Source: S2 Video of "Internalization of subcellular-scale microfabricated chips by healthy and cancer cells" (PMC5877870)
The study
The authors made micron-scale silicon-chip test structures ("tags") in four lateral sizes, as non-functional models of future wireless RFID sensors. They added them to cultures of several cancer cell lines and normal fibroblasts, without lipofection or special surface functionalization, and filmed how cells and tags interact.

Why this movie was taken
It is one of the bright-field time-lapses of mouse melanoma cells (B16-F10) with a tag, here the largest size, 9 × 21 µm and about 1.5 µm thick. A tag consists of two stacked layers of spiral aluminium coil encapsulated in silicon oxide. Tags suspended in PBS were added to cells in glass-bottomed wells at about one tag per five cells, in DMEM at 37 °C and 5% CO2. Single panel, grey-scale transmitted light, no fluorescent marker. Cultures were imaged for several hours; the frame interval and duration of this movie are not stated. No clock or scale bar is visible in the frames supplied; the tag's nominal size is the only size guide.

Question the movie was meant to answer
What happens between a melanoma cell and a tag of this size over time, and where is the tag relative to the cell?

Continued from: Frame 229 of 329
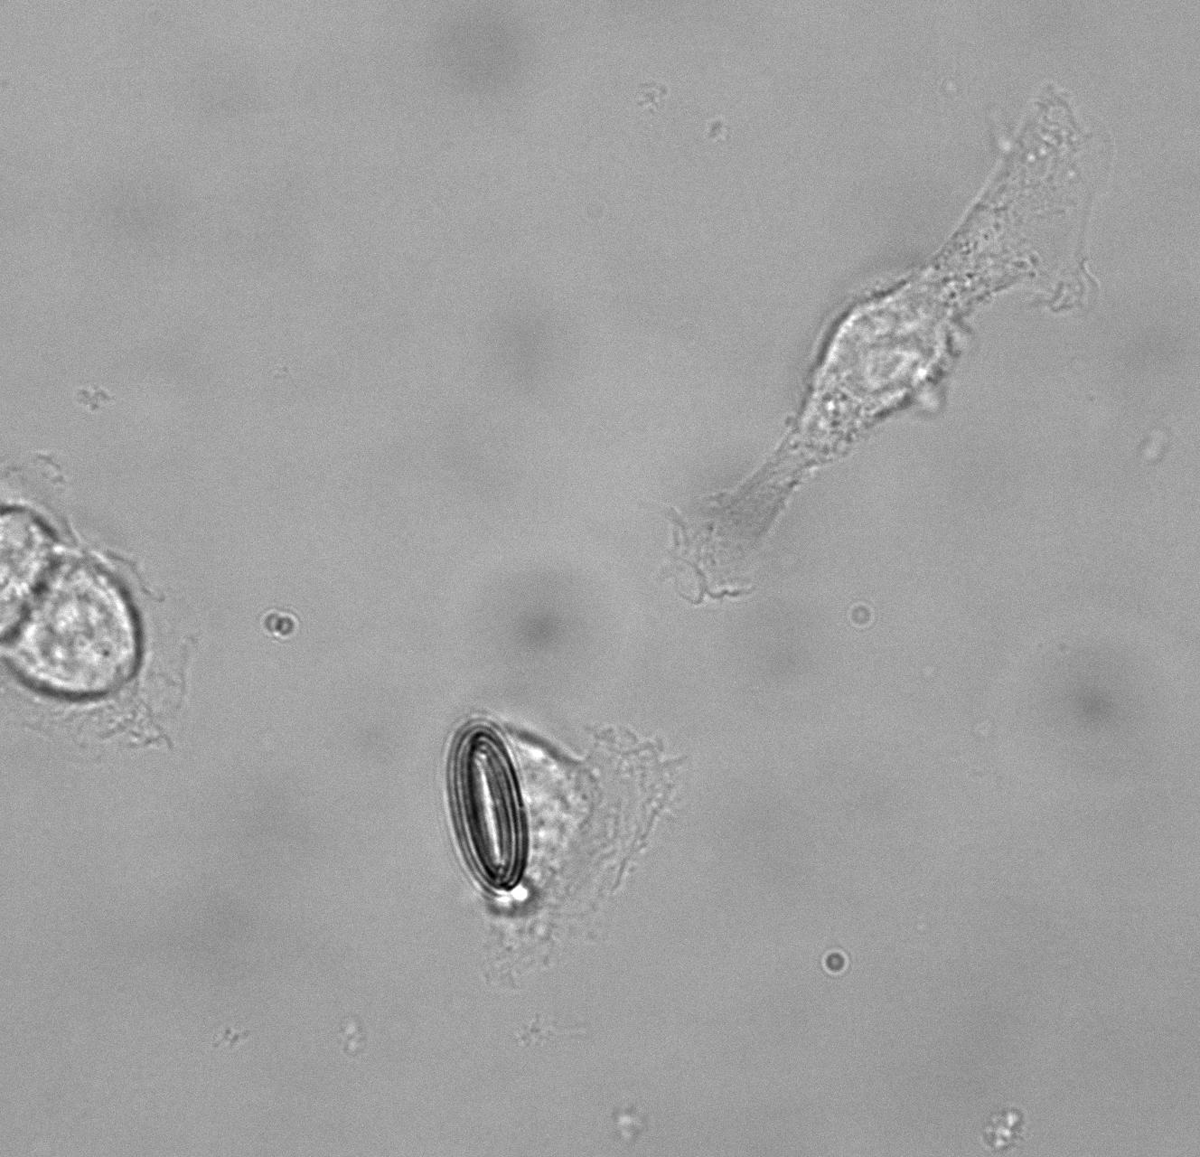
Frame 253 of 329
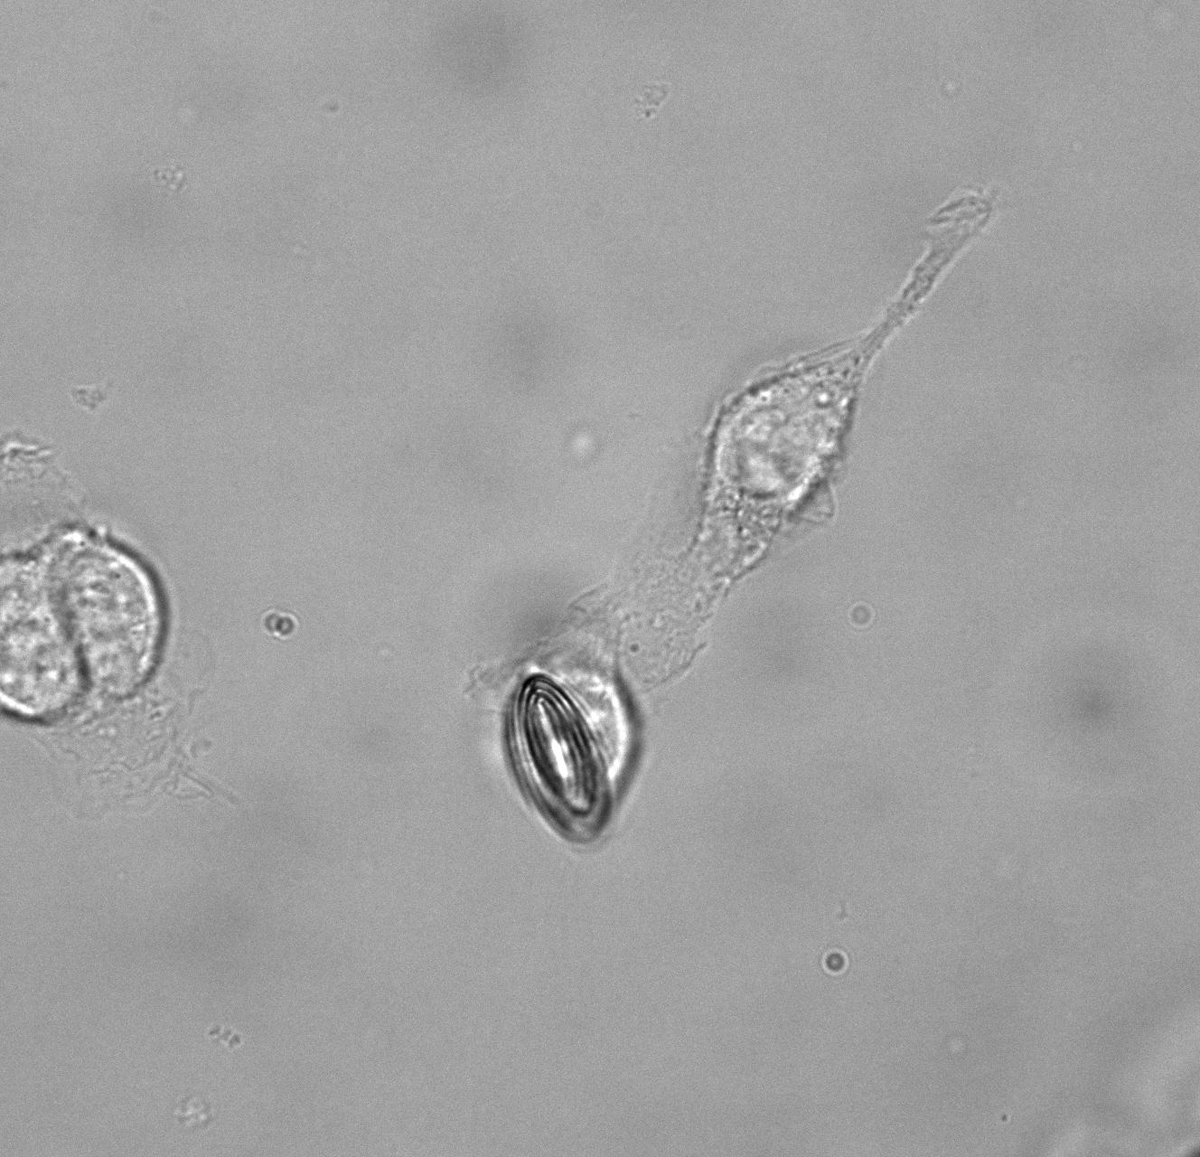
The tagged cell has made contact with the elongated tagless neighbour, then contracted toward it, drawing the tag along. Its crescent front first broke into several ruffling sheets, leaving two opposed fronts: one facing the neighbour, the other beyond the tag's far end. The neighbour shifted its body closer, opened a broad lamella toward the cell and left a slender tail behind. Their thin margins met or overlapped while the tagged cell was still stretched. Its far sheet then vanished and the body rounded up, probably through adhesion release and actomyosin contraction. The contact has not triggered mutual withdrawal so far, but whether it anchors the cell or transmits pull is unknown.

The tag stayed beside the body, crept toward the far sheet and swung nearly upright, then moved about 0.6 of its length back in the final contraction. Its coil has lost focus, again suggesting lifting or tilting. A continuous rounded outline now meets the tag's rear end, but cannot distinguish wrapping from attachment beside it. The carried debris is no longer distinguishable.

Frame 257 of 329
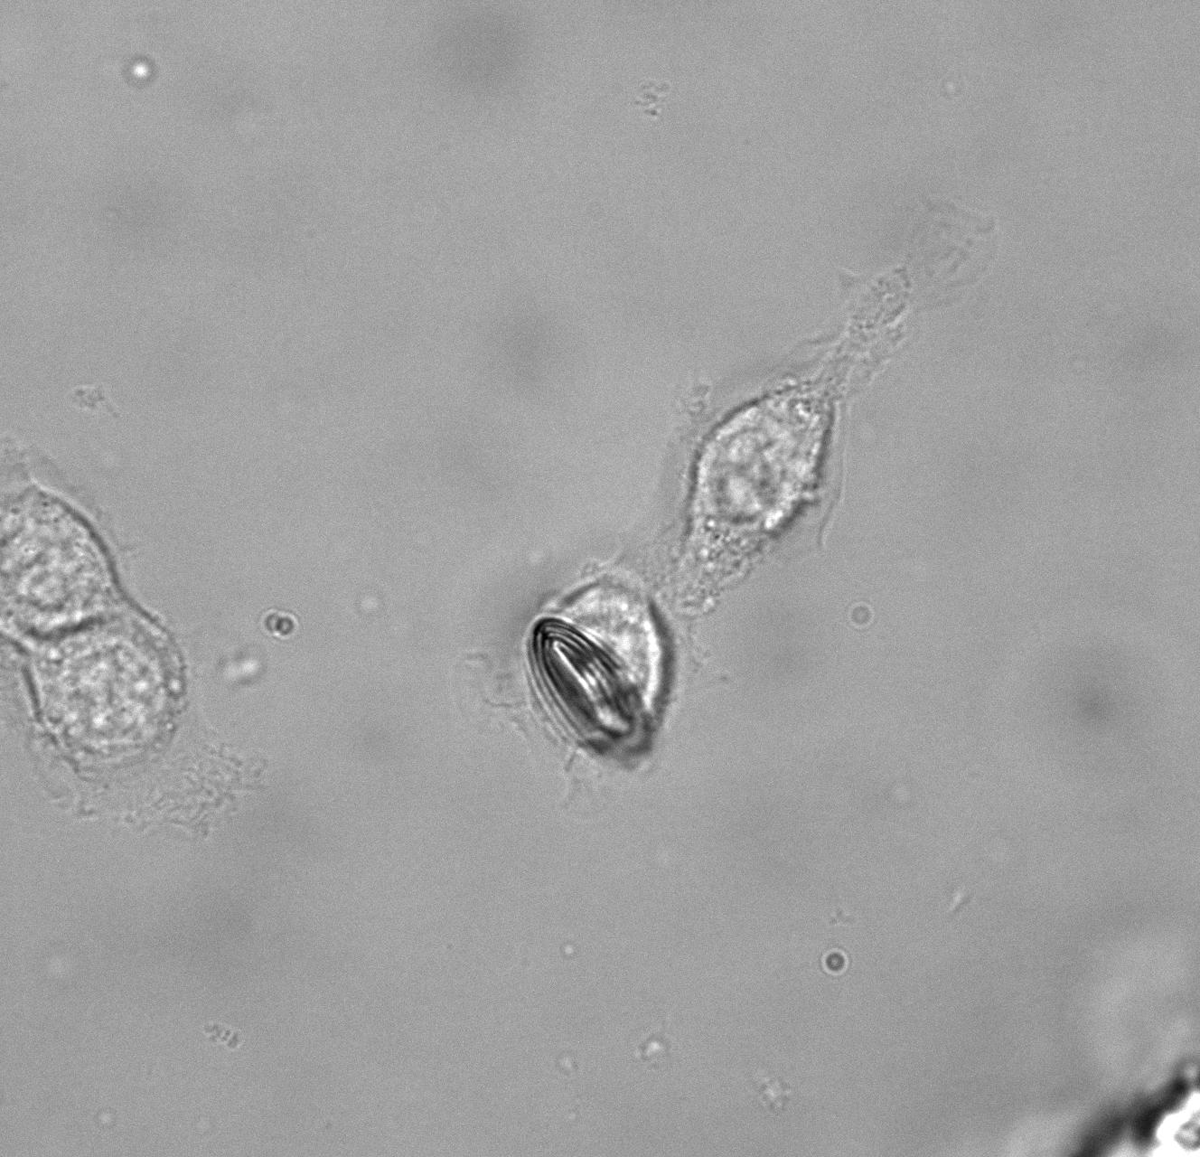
Both contacting cells are shifting protrusion away from their shared border, although their bodies have kept drawing closer. The neighbour's lamella shrank gradually to a short granular lobe, with faint thin margins still spanning the gap. Its far tail stayed slender, then quickly widened and opened a thin sheet at the tip. A pointed sheet at the contact lasted only briefly. The tagged cell put out small ruffles from beneath or around the tag, mostly opposite the neighbour. This suggests contact inhibition of locomotion, revising my remark that contact had triggered no withdrawal. However, both cells have reversed without contact before.

The compact tagged body probably kept contracting, carrying the tag about 0.4 of its length toward the neighbour and turning it 10–15°. The tag looks slightly foreshortened and its trailing end blurs, suggesting further tilting. The new fringe fits cell spreading below it, but does not establish engulfment.

The touching pair rotated substantially about its shared contact and flattened.

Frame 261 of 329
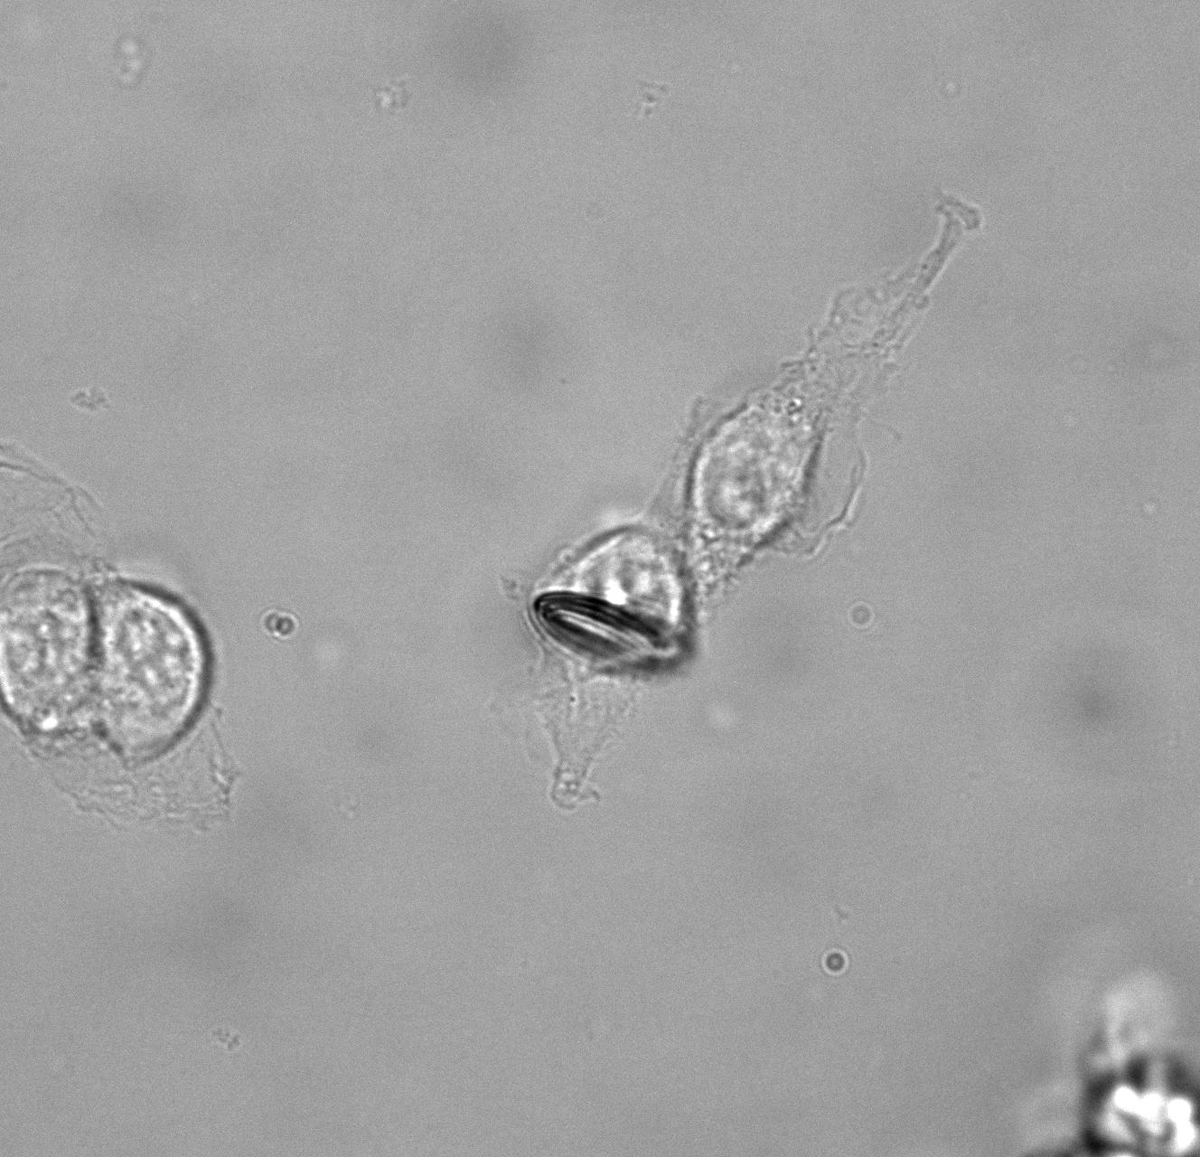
The contacting cells have drawn closer instead of separating, which weakens my contact-inhibition interpretation: protrusion away from the border has not yet become movement away. The tagged cell's compact body advanced to the neighbour's granular lobe, with a taut membrane edge spanning beside it. Beyond the tag, it opened a rounded ruffling lobe and a pointed sheet. The lobe folded away, while the sheet persisted and narrowed to a stalk with a ruffled tip, probably held by a distal adhesion. The neighbour's far sheet thinned early, then partly refilled with ruffles along its length and side.

The tag moved about 0.4 of its length toward the neighbour and turned roughly 35–40°, mostly in the last two steps. One end barely moved while the other swung with the body, like a plate on a pivot. Its narrower profile suggests it is tipping on edge against the rounded cell. A thin, angular margin briefly stood outside its free flank, so cell membrane reaches past it, but a sheet underneath and a wrapping sleeve both fit.

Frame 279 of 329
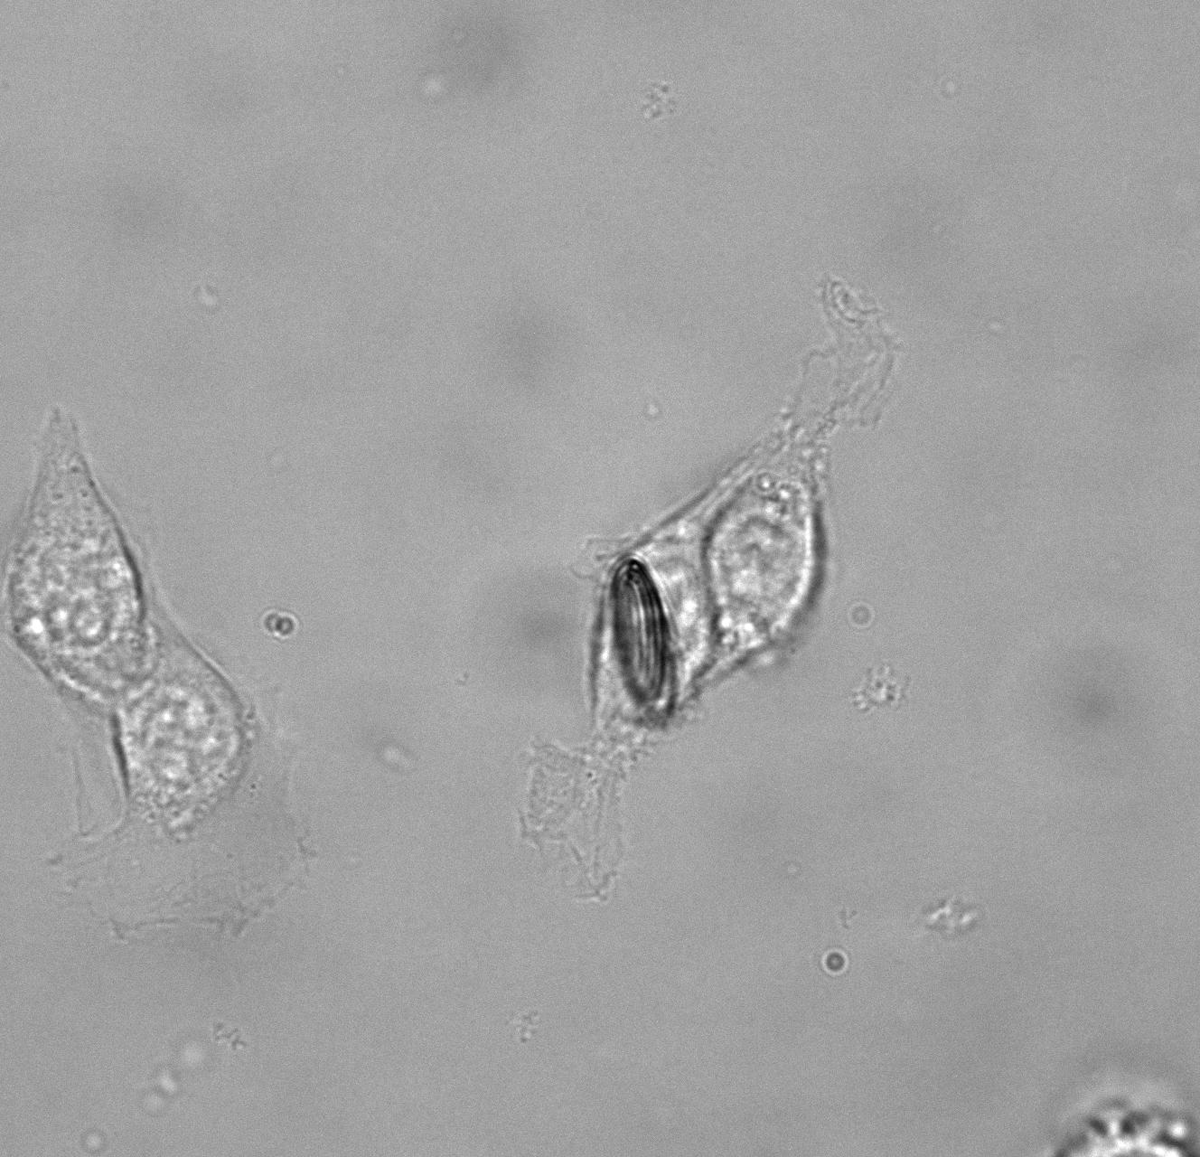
The two contacting cells have become a compact doublet, pressing their bodies along a broad shared border while protruding from opposite outer ends. Protrusion is thus biased outward without separation, perhaps because cadherin adhesions and actomyosin tension hold them together; a smooth, taut edge now runs along one side of both. The neighbour's far sheet thinned to a tether, then shortened and reopened as ruffles as its body moved toward the tagged cell. The tagged cell's outer sheet first fanned out beside a transient side ruffle, then narrowed to a stalk with a ruffled tip.

The tag barely turned until its cell began compacting, then swung roughly 60° in steady steps while its centre moved only about a quarter length. It now lies along the flattened cell body, still foreshortened but more evenly focused. A thin, taut margin arches outside its free flank, strengthening the case for enclosure within the cell's outline, though a margin passing beneath is not excluded.

The touching pair also rotated, then stretched apart to a narrow contact behind one broad lamella, without any tag.

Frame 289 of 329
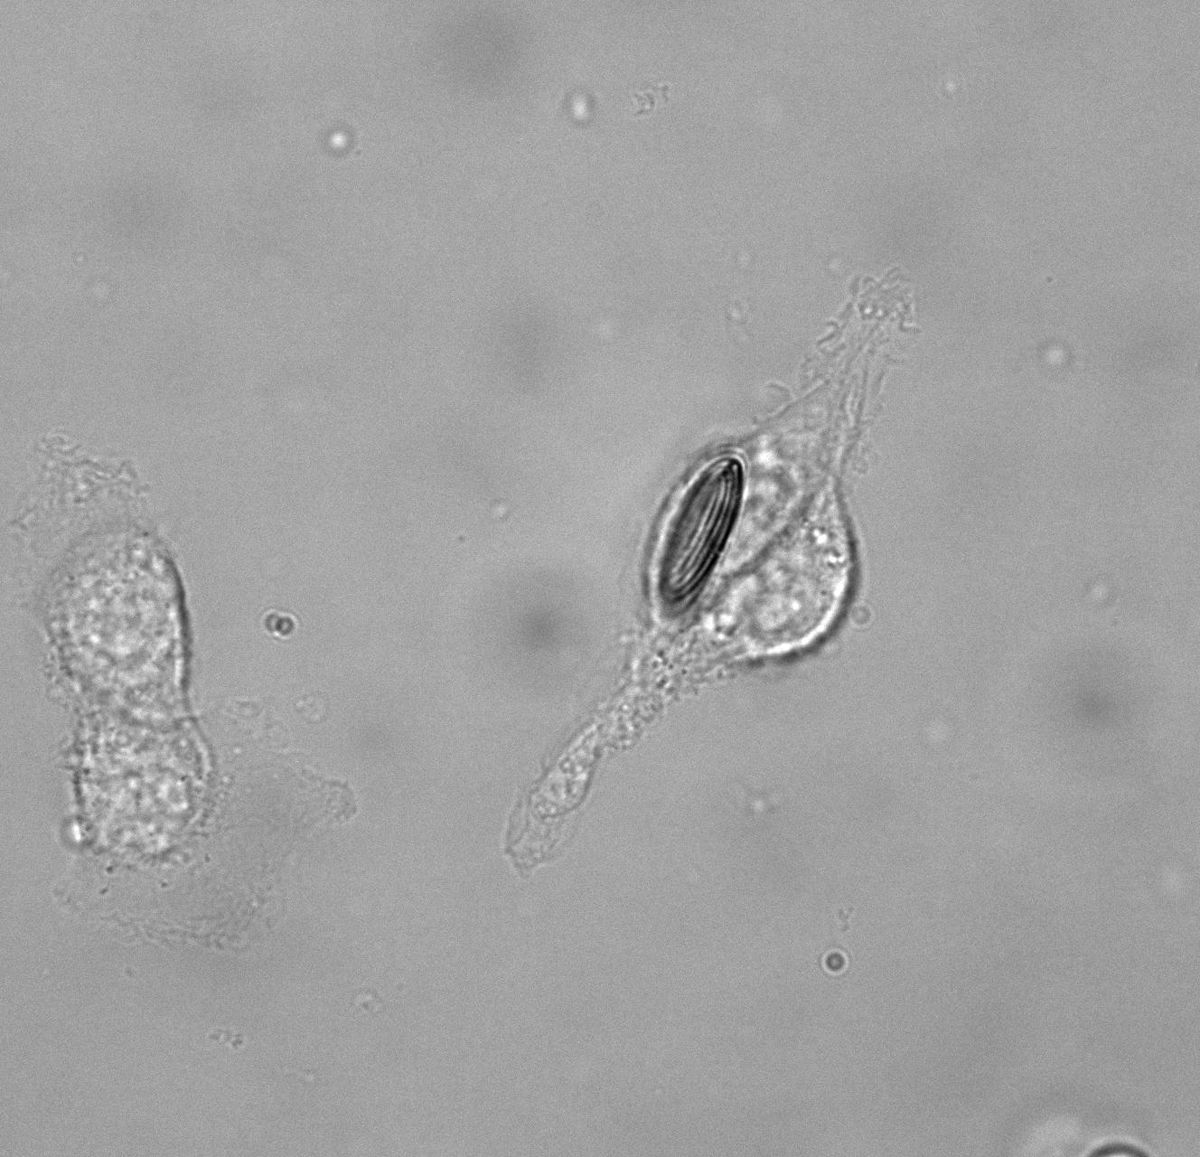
The contacting cells remain a doublet and are turning about their shared border, with the tagged cell sliding past its neighbour. The border swung from nearly upright to diagonal as the tagged body moved along it and the neighbour's body shifted the opposite way. Cell–cell adhesion plus opposed traction at the outer protrusions probably drives this. The outer sheet beyond the tag narrowed to a long tapered process, whereas the opposite one thinned almost to a thread, then reopened with ruffles. The processes stayed out as the bodies shifted, so which cell owns each is now unclear.

The tag moved about 0.7 of its length with the body, turned roughly 45°, then swung back slightly. A smooth, rounded margin stayed outside its free flank and curves around its upper end. This persistence through turning favours engulfment over a transient sheet beneath, without proving it.

The tagless pair rotated farther, in the opposite sense, so doublet rotation needs no tag.

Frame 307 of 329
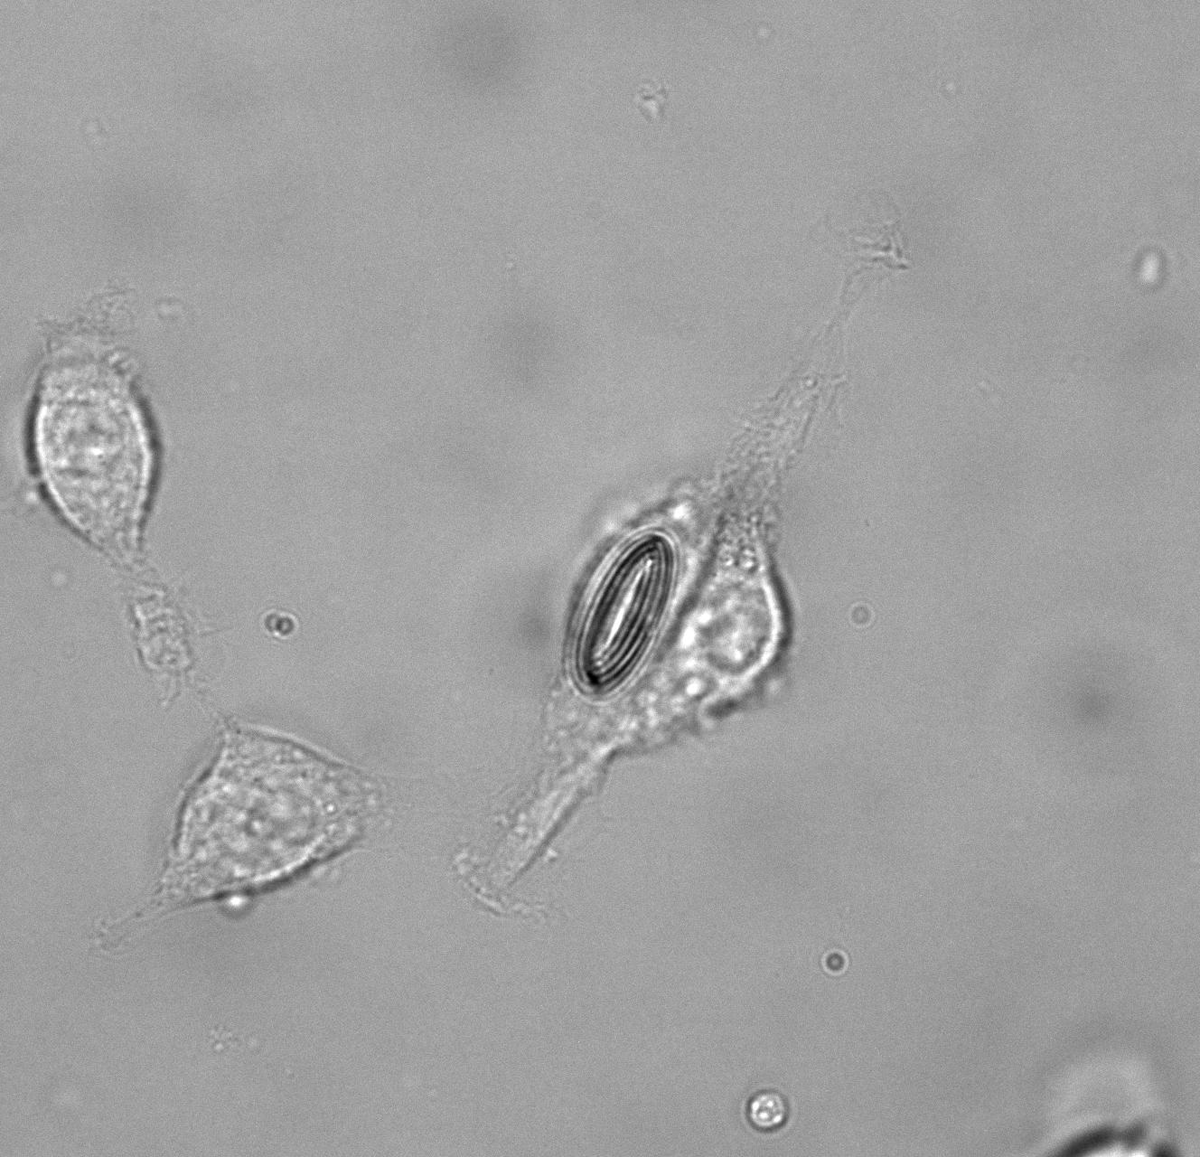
The doublet is still sheared along its shared border, but the tagged cell has reversed and slid back alongside its neighbour. The border steepened until the two bodies lay side by side, while the processes at both ends repeatedly fanned out and narrowed, the far one lengthening. The neighbour's cytoplasm now appears to run into both processes, so it may span the doublet. Traction at those ends and cell–cell adhesion probably drive the rearrangement.

The tag first moved about a quarter length away, then steadily back by about 0.9, changing its heading little. Its narrowed profile has broadened to nearly nominal proportions, so it has rolled back toward flat as the body lowered. It stays inside the rounded margin, with granular cytoplasm at its upper end. That further favours engulfment, though cell spread beneath could still contribute.

The tagless pair separated to a thin strand bearing a small swelling. One partner's lamella came close to the doublet's process, then withdrew, possibly through contact inhibition, though touching is unclear.

